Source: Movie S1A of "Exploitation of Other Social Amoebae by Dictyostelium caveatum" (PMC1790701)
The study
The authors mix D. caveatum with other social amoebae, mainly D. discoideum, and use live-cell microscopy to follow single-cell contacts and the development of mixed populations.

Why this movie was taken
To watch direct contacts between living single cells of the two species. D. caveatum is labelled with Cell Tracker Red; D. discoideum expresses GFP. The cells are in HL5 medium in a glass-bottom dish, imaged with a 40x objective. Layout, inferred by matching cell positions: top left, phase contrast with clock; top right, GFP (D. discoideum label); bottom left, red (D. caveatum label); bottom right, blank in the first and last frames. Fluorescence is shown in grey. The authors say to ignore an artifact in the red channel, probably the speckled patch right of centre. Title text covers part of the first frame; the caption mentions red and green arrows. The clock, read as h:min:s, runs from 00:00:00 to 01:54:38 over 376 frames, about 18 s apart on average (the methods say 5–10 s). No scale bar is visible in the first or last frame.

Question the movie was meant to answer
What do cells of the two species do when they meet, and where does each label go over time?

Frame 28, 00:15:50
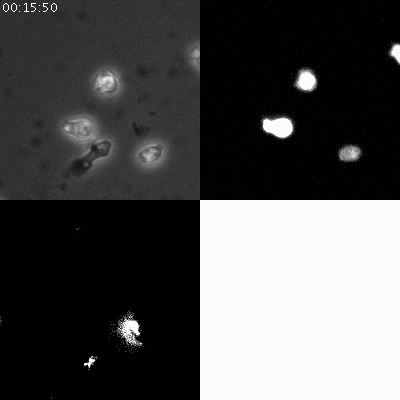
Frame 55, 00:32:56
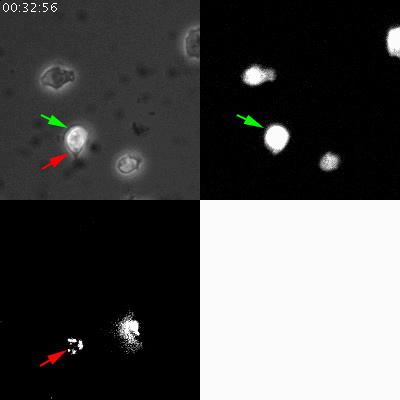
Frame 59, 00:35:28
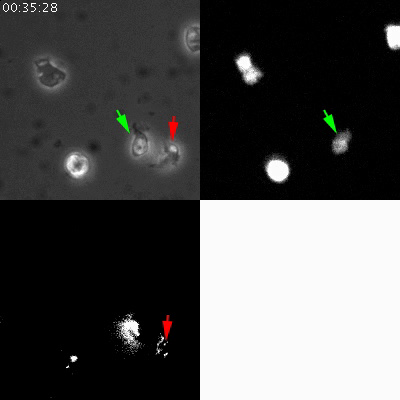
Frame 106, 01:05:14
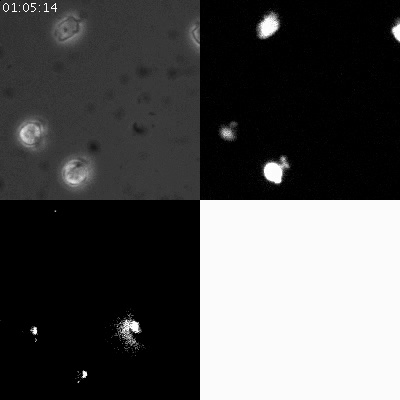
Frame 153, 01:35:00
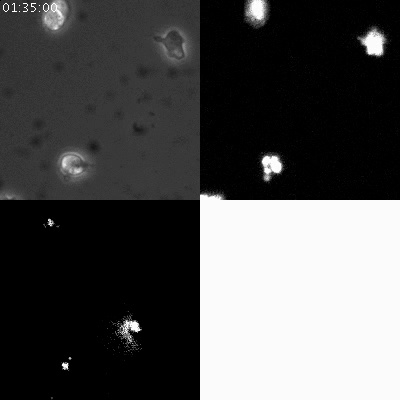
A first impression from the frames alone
Prey splits into discrete round bodies within about two minutes of capture, before its GFP falls. Seen: the dim prey presses against the predator at 36:06 and shares one outline at 36:44. It appears as two rounded GFP bodies by about 38:00, clearly apart at 46:14, with a small third body by 48:46 and about five faint specks by 1:15:22. Per the notes, summed GFP of this unsaturated meal stays level to about 50 min, then falls to about 30% by 1:16:38. Established: acid and proteolysis reduce GFP signal in phagosomes. Inference: the predator divides a whole eukaryotic cell mechanically, by cortical constriction, phagosome fission or piecemeal uptake, before most digestion. Alternatives are a still-connected prey folded into lobes, or prey that rounds up and attempts division after capture. This order of events is not predicted by the background.

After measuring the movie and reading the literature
Predator amoeba quickly splits swallowed prey in two
In two of the four meals followed, a predatory amoeba turned a caught cell of a related species into two separate-looking pieces within about three minutes, and in the one meal that could be followed the prey's green label faded only later; the paper's own Figure 1A shows that same meal splitting.

What cannot be tested comes first. Nothing here labels membranes or nuclei, and nothing tests whether the pieces stay joined. The cause of the split is therefore open.

The event itself is real. A D. caveatum cell meets a dim D. discoideum cell at 36:06. They share one outline at 36:44, and the prey's GFP lies in two round bodies at 38:00. Free cells can also look lobed, so I measured the dip between peaks in the same way before and after capture. It never fell below 0.81 of the dimmer peak in 59 free-prey frames, and was below 0.70 in all 21 measured frames after the split. The gap did not stay empty. It reached 0.07 at 38:38, refilled to 0.44-0.68 for about two minutes, emptied at 43:42-46:52, and partly refilled when a third body appeared between the two.

GFP was level at about 35k from contact to 50:40, then 28k at 59:32 and 11k at 1:16:38. The stretch between could not be measured. The sum also dropped by about a fifth just before engulfment, unexplained, so mild early loss is not excluded. The later fall was measured in one meal only.

Rapid splitting occurred in two of the four meals I could follow. In movie S1B the first meal divides about two minutes after contact and shows three or four peaks by six to seven minutes, with little GFP change. The second stays one round body until about 22 minutes on the clock, and two separate bodies are seen at 25:34, some 13-16 minutes after enclosure. The main movie's first meal keeps one main, saturated body for over 40 minutes. The two-minute rule is therefore not general.

In S1B's first meal a GFP spike still projects after division, and a small motile GFP piece later crawls off. This hints that a partly engulfed live cell is being cut, in that one meal. Fission of a closed phagosome fits the slow meal better.

The main finding is already published: Figure 1A of the source paper is this event, and its legend says the prey is fragmented within the time of engulfment. The S1B caption reports the crawling remnant. Splitting before degradation is known for worm exophers. What remains is a GFP curve for one meal, a refilling gap, and one slow meal.

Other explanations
1) Connected prey folded or squeezed into lobes: for, dip back to 0.44-0.68 at f65-68 and 0.26-0.38 at f78-83; against, 0.06-0.22 at f72-77 and later 3-4 bodies. About 35% for the first 5 min, about 25% to 50 min.
2) Fission of a closed phagosome instead of cutting at the cup: for, one smooth shared outline at f61-62 and the late division of S1B's second meal; against, the projecting spike in S1B's first meal. This is a rival mechanism within the division reading, not excluded.
3) Prey attempts its own division: third and later pieces, unequal, argue against; no nuclear label. About 5%.
4) Focus, overlap or display artefact: under 5%; repeats in S1B, seen in phase, absent in 59 free-prey frames.
5) Digestion already under way at the split: level GFP argues against strong acidification, but a sum 20% below the free median at capture leaves mild early loss open.

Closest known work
Nearest: PMC1790701 (opened, source): same event, timing and claim. Left as new: only the GFP curve of one meal, the refilling gap, and a slow counter-example (1 meal). It cites Waddell's electron microscopy of prey engulfed in small pieces (Waddell not opened).
PMC8616307 (opened at passages): review, D. caveatum ingests D. discoideum by trogo- and phagocytosis; no split timing.
PMC10023159 (opened at passages): worm exopher phagosomes split before lysosomal degradation, lysosome activity not needed for splitting; same order, about 2 h scale, other system.
PMC8053999 (opened at passages): macrophages fold and sometimes break engulfed hyphae by actin and myosin; different prey.
PMC8417116 (opened, abstract passage): PIKfyve/Atg18 phagolysosome fragmentation, a late step.
PMC11581207 (opened at passages): polar-body corpse breakdown over about 90 min.
PMC10309190 (opened, searched words gave nothing relevant).

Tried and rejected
First segmentation counted green arrows as GFP (about 10.7k each); redone with coloured pixels masked. First free-prey control used sampled frames and a different smoothing (lowest dip 0.76 at f57); rerun on all 59 frames with the same measure (lowest 0.81). The first tracker also swallowed a neighbour at f13. Late trackers lost the meal at a saturated neighbour; hand-set positions used from f96. Frames 84-96 left unmeasured. One script failed on import. First meal not used for intensity (saturated). S1B second meal: hand-placed crops; a dim free cell touches it, and a 0.0 dip at frame 107 is that neighbour, not a split. S1B frame 91 dip returned to 0.86 as pieces overlapped. An earlier draft gave the slow delay as over 20 min and the level GFP as 20 min; both corrected. S1C not opened: no GFP prey by its caption.

